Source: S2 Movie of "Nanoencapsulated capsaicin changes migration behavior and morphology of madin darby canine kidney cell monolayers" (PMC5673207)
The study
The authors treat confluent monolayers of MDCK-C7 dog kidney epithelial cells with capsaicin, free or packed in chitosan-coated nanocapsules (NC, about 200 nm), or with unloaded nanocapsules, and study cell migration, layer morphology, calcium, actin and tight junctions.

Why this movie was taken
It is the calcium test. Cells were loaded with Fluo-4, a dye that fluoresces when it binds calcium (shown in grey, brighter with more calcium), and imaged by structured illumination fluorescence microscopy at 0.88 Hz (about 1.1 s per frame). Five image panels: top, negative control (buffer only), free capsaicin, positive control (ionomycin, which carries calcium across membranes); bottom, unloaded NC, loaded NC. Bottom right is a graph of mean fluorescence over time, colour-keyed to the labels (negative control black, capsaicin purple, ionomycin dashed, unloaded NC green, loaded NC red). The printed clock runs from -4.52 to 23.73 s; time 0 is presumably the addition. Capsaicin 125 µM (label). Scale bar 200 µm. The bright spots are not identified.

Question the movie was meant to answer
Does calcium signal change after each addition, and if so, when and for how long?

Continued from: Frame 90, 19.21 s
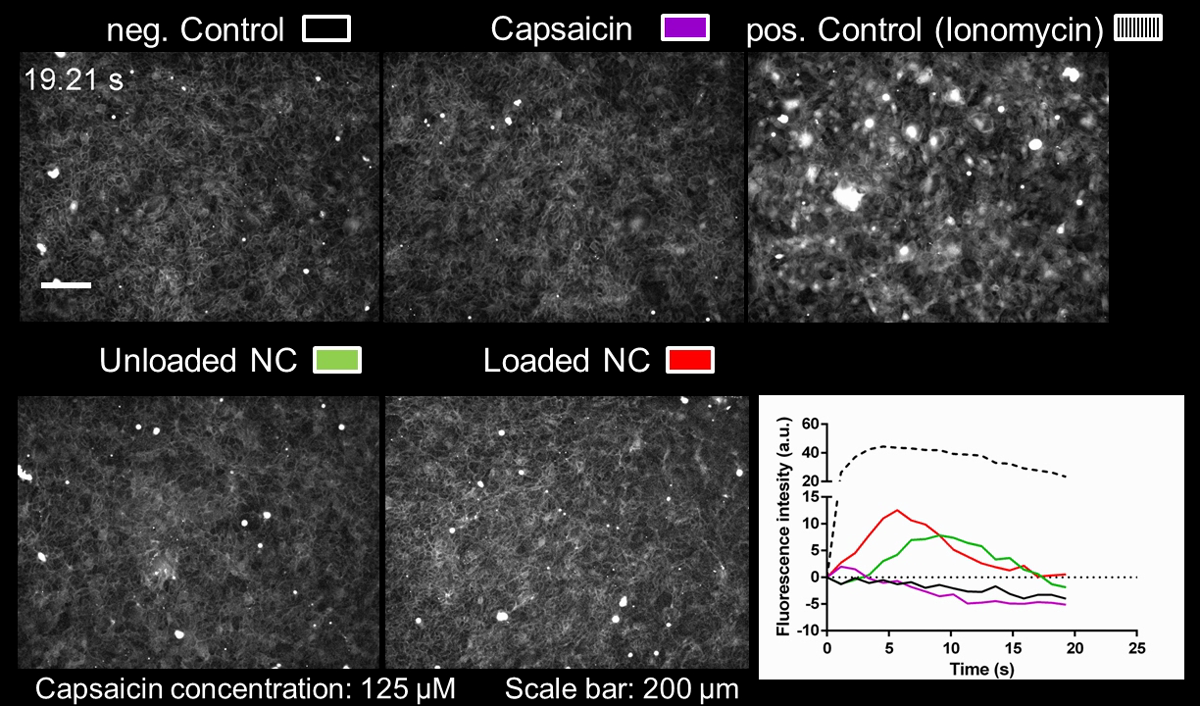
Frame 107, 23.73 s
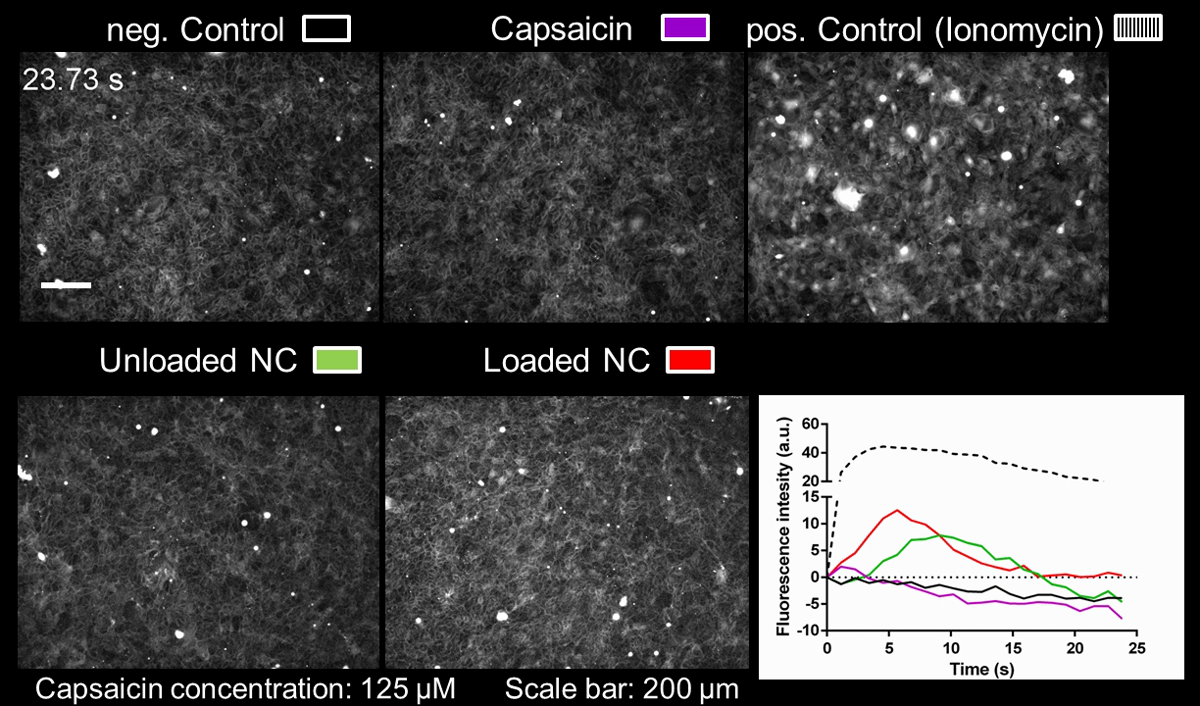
The cells under unloaded capsules complete their calcium transient: mean Fluo-4 falls from about −1.9 to −4.6 units, meeting buffer by about 20-21 s, and the last bright central cells fade almost into the mesh. Clearance has probably caught up with whatever calcium source the carrier opened.

The loaded-capsule layer stays flat near 0.5, about 4 above buffer, with few bright cells. Both capsule layers end brighter than before the addition, by about 9 units (loaded) and 6 (unloaded), and their darkest places are raised nearly as much. This is more likely light added with the capsules, or a small focus change, than calcium held in the cells. It also means that neither graph's zero marks the layer's true resting level, so onset and return are safer to compare than height.

Ionomycin's signal eases from about 23 to just below 20, or only about 10 above its pre-stimulus level because the time-0 frame was defocused. Roughly a fifth of the sheet still stands well above baseline, against about two thirds at the peak, so its calcium load outlasts both transients. Free capsaicin slips to nearly −8 without responding cells, probably bleaching or focus drift. No gaps open in any layer over these seconds.

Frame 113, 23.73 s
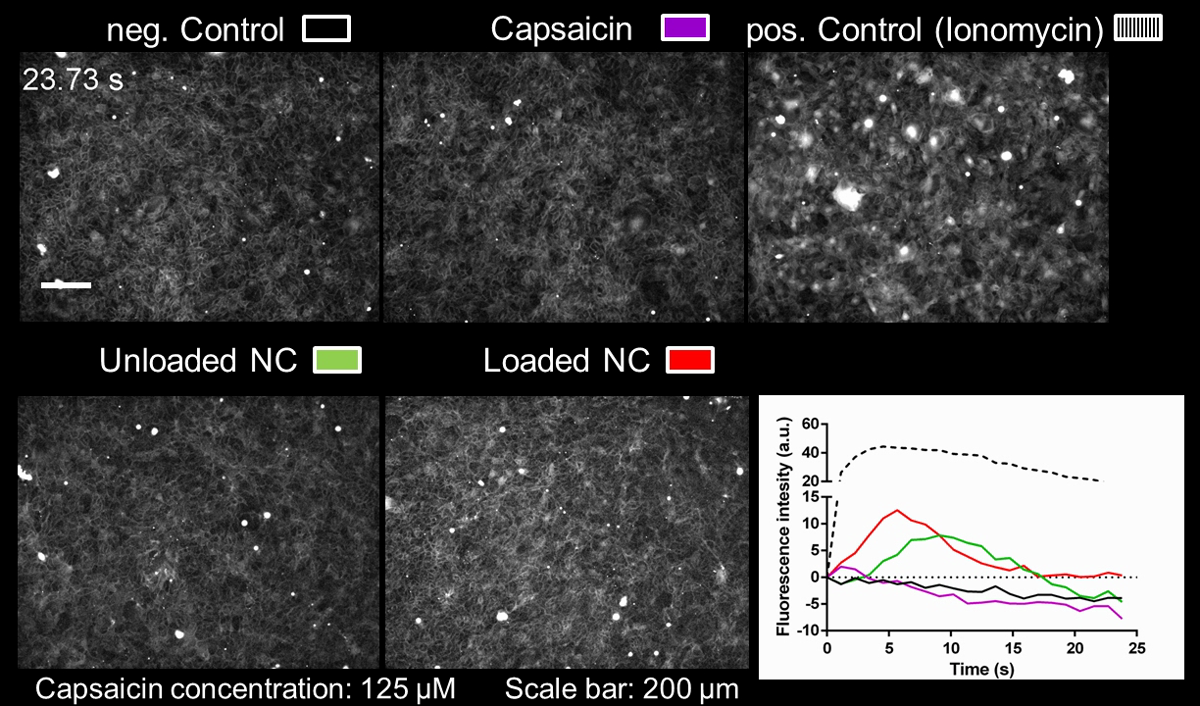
The cells show no new calcium activity here: the clock stays at 23.73 s and every layer and trace is unchanged, so the movie is holding its last time point. This stillness is not evidence that calcium has stabilised, and the later course of ionomycin's slow decline remains unknown.

Over the recorded time, both capsule types raised calcium briefly in a similar share of the sheet, about 30%, against under 1% in buffer or free capsaicin. Under loaded capsules cells lit up from about 2.3 s, and the mean peaked near 5.7 s and levelled off by about 17 s. Under empty ones they started near 3.4 s, and the mean peaked near 9 s and met buffer by 20-21 s. Responses were of similar height, but a responding spot stayed above half-maximum for about 4.5 s with cargo and 7 s without. The carrier is therefore sufficient to trigger a transient, and the cargo goes with an earlier, shorter one, though one layer per condition cannot separate a drug effect from delivery timing or identify the calcium source.

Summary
MDCK-C7 cells keep cytosolic calcium low with membrane and ER pumps, so a brief leak or release shows as a Fluo-4 rise that pumping then reverses. At −4.52 s all five layers are dim, continuous sheets. Ionomycin, which needs no receptor, raises calcium within 1.13 s; its mean peaks near 44 units around 4.5 s (about 36 above its true pre-stimulus level), then declines below 20, partly masked by drifting haze. Under loaded capsules, scattered cells brighten from about 2.3 s; the mean peaks near 12.5 at 5.65 s and flattens near 0.5 from 17 s. Under unloaded capsules, cells start near 3.4 s at one edge; the mean peaks near 7.8 at 9 s and meets buffer by 20-21 s. Both responses involve about 30% of the sheet and add about 10 units to the level just before cells light up; the loaded one is faster and shorter. Pumps probably outpace a source that closes or runs down. Free capsaicin's early blip of about 2 units is refocusing; it then drifts to almost −8 without responding cells. No gaps open in these seconds; in the paper's other movie they appear under capsaicin only after hours.

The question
Largely answered for timing. Calcium rises after ionomycin (within 1.13 s, still raised at the end), loaded capsules (about 2.3 s until roughly 17 s) and unloaded capsules (about 3.4 s until 20-21 s). Buffer and free capsaicin give no response. The frames at 3.39, 10.17, 19.21 and 23.73 s show onset, crossover and recovery. Liquid seems to reach the layers up to a second or two apart, so lags are good to about that. Amplitude is less certain: each capsule addition also lifts the whole layer by about 10 units, dark places included, probably as background light. Elsewhere, 300 µM capsaicin raised calcium in MDCK II cells, read every 3 min [PMC5797179], so 125 µM over 24 s may be too little or too short. One layer per condition cannot establish a drug effect, and the movie cannot identify the calcium source.

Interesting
First, cells under both capsule types respond at different times: in the loaded layer one side leads, and in the unloaded layer the response crosses from the upper edge at several hundred µm/s, faster than usual cell-to-cell calcium waves. Uneven arrival of capsules probably sets the order, perhaps with carried ATP. The staggering is fairly certain, its cause not. Fluorescent capsules, single-cell traces and apyrase or gap-junction block would test this.

Second, cells beside a small irregular, dark-slit area present before addition peak only at about 12.4 s under unloaded capsules and are among the last to fade. A local defect might expose more membrane to the carrier or slow calcium clearance. The lateness is clear, but there is one site and a smooth glow lies nearby, so confidence in the cause is low. Small wounds made before capsule addition, with a membrane-integrity dye, would test it.

Third, ionomycin-treated cells differ greatly in brightness, and their signal declines from about 4.5 s despite the ionophore, even where no haze passes. Uneven dye loading, resting calcium or pump capacity could explain the differences; clearance, bleaching or dye leakage the decline. The pattern is clear, the cause open. A ratiometric dye, with and without pump inhibitors, would help separate these.

